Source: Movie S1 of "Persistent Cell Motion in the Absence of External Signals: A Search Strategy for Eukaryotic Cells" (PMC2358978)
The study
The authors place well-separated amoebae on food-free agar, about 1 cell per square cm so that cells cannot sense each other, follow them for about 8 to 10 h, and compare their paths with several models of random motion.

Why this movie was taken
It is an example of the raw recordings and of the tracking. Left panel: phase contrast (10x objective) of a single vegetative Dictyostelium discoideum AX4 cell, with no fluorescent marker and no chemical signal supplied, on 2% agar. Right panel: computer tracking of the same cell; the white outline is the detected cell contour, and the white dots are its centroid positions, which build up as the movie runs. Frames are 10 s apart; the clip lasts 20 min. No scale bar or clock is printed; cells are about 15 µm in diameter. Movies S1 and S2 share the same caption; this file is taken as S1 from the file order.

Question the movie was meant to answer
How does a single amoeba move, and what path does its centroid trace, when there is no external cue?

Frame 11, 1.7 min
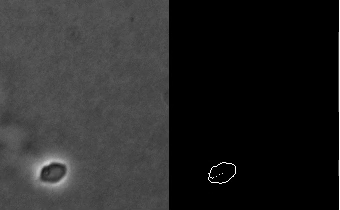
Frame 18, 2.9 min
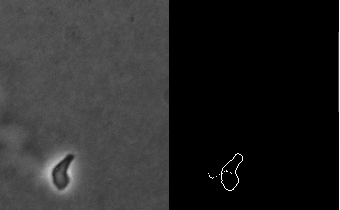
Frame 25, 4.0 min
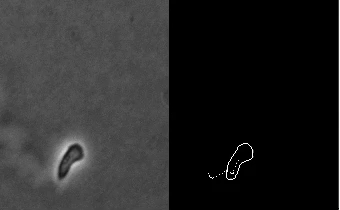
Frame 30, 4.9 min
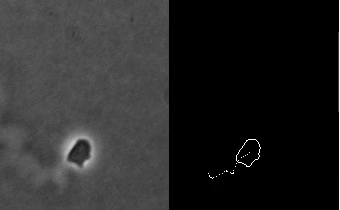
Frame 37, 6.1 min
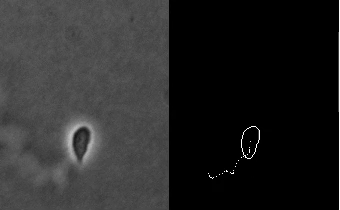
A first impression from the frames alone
A nearly regular stretch and compaction cycle of about 2 to 3 min. Seen: stretched or forked forms recur near 1.0, 3.4, 5.7, 7.9, 9.6, 11.6, 14.3, 17.1 and 19.3 min, with compact, often angular forms near 2.2, 4.7, 6.8, 8.9, 10.8, 12.9, 15.5 to 16.0 and 18.2 min. The spacing looks more even than independent random contests would suggest. Established: cyclic shape, speed and traction changes have been described in amoeboid cells. Inference: one mechanochemical cycle may set when direction is chosen even if the choice of direction is random, so random-motion models with continuous turning could miss a clocked decision. Only about eight cycles are present and the sampled times may exaggerate regularity.

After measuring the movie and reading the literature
Crawling amoeba stretches and rounds up semi-regularly
Two lone amoebae in two 20-minute clips stretch and round up about every two to two and a half minutes, slow while stretching and fast afterwards, but neither clip shows an accurate clock, and similar shape oscillations at this tempo are already published for the same species and state.

Missing tests first: myosin inhibition, long recordings and many cells cannot be examined here. The tests of a clock that could be run came out mostly against it. Only two cells, 20 min each, were counted.

The stretching and rounding is real. From the published outline in every frame, aspect ratio runs between 1.0 and 3.7, and 9 of 9 stretched and 8 of 8 compact times listed by the first reader match measured extremes. An independent segmentation agrees (r = 0.99). Intervals in S1 average 2.3 min.

Regularity is weak. S1 shape correlates with itself at 150 s (0.31), not convincingly above damped random series (p = 0.06-0.105). At the second cycle 0.03 is left, and -0.02 in S2; a simulated clock with 10% jitter falls that low in under 1% of runs, though one with 20-30% jitter does so in 4-16%. S2 has no first-cycle peak either (0.07). In favour of rhythm, S1 peak spacing (CV 0.18) beats surrogates at p = 0.03-0.05 over a middle range of thresholds, and S1 speed has a 150 s correlation of 0.39 (p = 0.006 or 0.056 depending on null). These are uncorrected and do not robustly repeat in S2.

The clearest result is the coupling to speed: the centroid is faster in the 40 s after maximum stretch than before it at 15 of 15 peaks in two cells. I infer extension followed by rear retraction; the cause is untested. Turning is also larger before maximum stretch in 2 of 2 cells (joint p 0.012 or less), but the lag was picked after looking, slow centroids make direction noisy, and with only fast motion S1 alone loses significance (p = 0.13-0.17). The axis at maximum stretch predicts the next step no better than at shifted times. So an association between shape phase and turning is partly supported; a clocked decision is not.

The source paper plots no shape measure, but reports direction oscillating with a 2.35 min characteristic time, damping ratio 0.74 and no clear resonance peak, and uncorrelated, exponential-tailed turn intervals in 12 cells. Its final model does not miss this timescale. The nearest known work, Maeda et al. (PMC2581918), describes shape oscillation in 6 of 53 free vegetative cells, with periods of 2.5-3.5 min for rotating or oscillating starved cells and order that switches after 10-20 min. What may remain new is only the phase of turning within the shape cycle, which needs long tracks.

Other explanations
1. A clock-like cycle that sets when direction is chosen (about 10%). Needed: phase memory over cycles (came out against, 0 of 2 cells), even spacing in a second cell (against, or threshold-dependent), long tracks and myosin II inhibition (cannot be run). For: turning precedes stretch in 2 of 2 cells, S1 CV 0.18. Against: post-hoc lag and low-speed noise; the long axis at maximum stretch predicts the next displacement no better than at shifted times (p = 0.585, 0.066); across the paper's 12 cells turn intervals have an exponential tail and no autocorrelation. A turn as the cell slows and sends out a new pseudopod would give the same association without any clock.
2. Random pseudopod contests with only a refractory period (about 15%). For: S1 spectral peak not significant; S2 fits (P = 0.34). Against: S1 autocorrelation 0.31 is exceeded in only 3.7% of such simulations.
3. Segmentation or sampling artefact (under 1% for the cycle). Two segmentations agree; full-rate CV 0.18 vs reader 0.16, so sampling did not create the listed spacing.

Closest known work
Nearest: PMC2581918 (passages opened), Maeda et al. 2008. Vegetative and starved Dictyostelium without cues show elongation, rotation and oscillation of shape; starved oscillation example 2.5 min, range 2.5-3.5 min for rotation/oscillation; 6 of 53 vegetative wild-type cells oscillated; patterns last 10-20 min and switch stochastically; extension is followed by re-extension at an angle to the long axis. Same: species, state, tempo and loss of order. Differs: radial-profile autocorrelation, not AR peaks; the passages read give no turn timing by AR phase. They cite Killich et al. (not opened).
PMC2358978 (source, opened): 2.35 min for direction, not shape.
PMC2668753 (passages opened): a pseudopod about every 15 s, a faster event.
PMC2864235 (passages opened): amoeboid motility as alternating expansion and retraction.
PMC3310873, PMC3096608, PMC6799977, PMC8666840: search openings only.
Left as possibly new: only the association of turning with the pre-stretch phase, in 2 cells; no exhaustive search was made for it.

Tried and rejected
First verdict that direction timing was simply unsupported: a fixed-lag test found turning before stretch in 2 of 2 cells, so it is now partly supported as association only. Fixed-threshold segmentation lost bright cell interiors; replaced by a halo-bounded one. Area is not independent: authors' outline carries a margin and area tracks perimeter, r = 0.93, 0.92. S2 CV 0.12, p = 0.003-0.008 came from dropped edge peaks; with edges 0.24, p = 0.16. Long axis at maximum stretch as a predictor of next displacement failed the shift test. Nearly identical AR2 periods as evidence for one mechanism: intervals too wide.

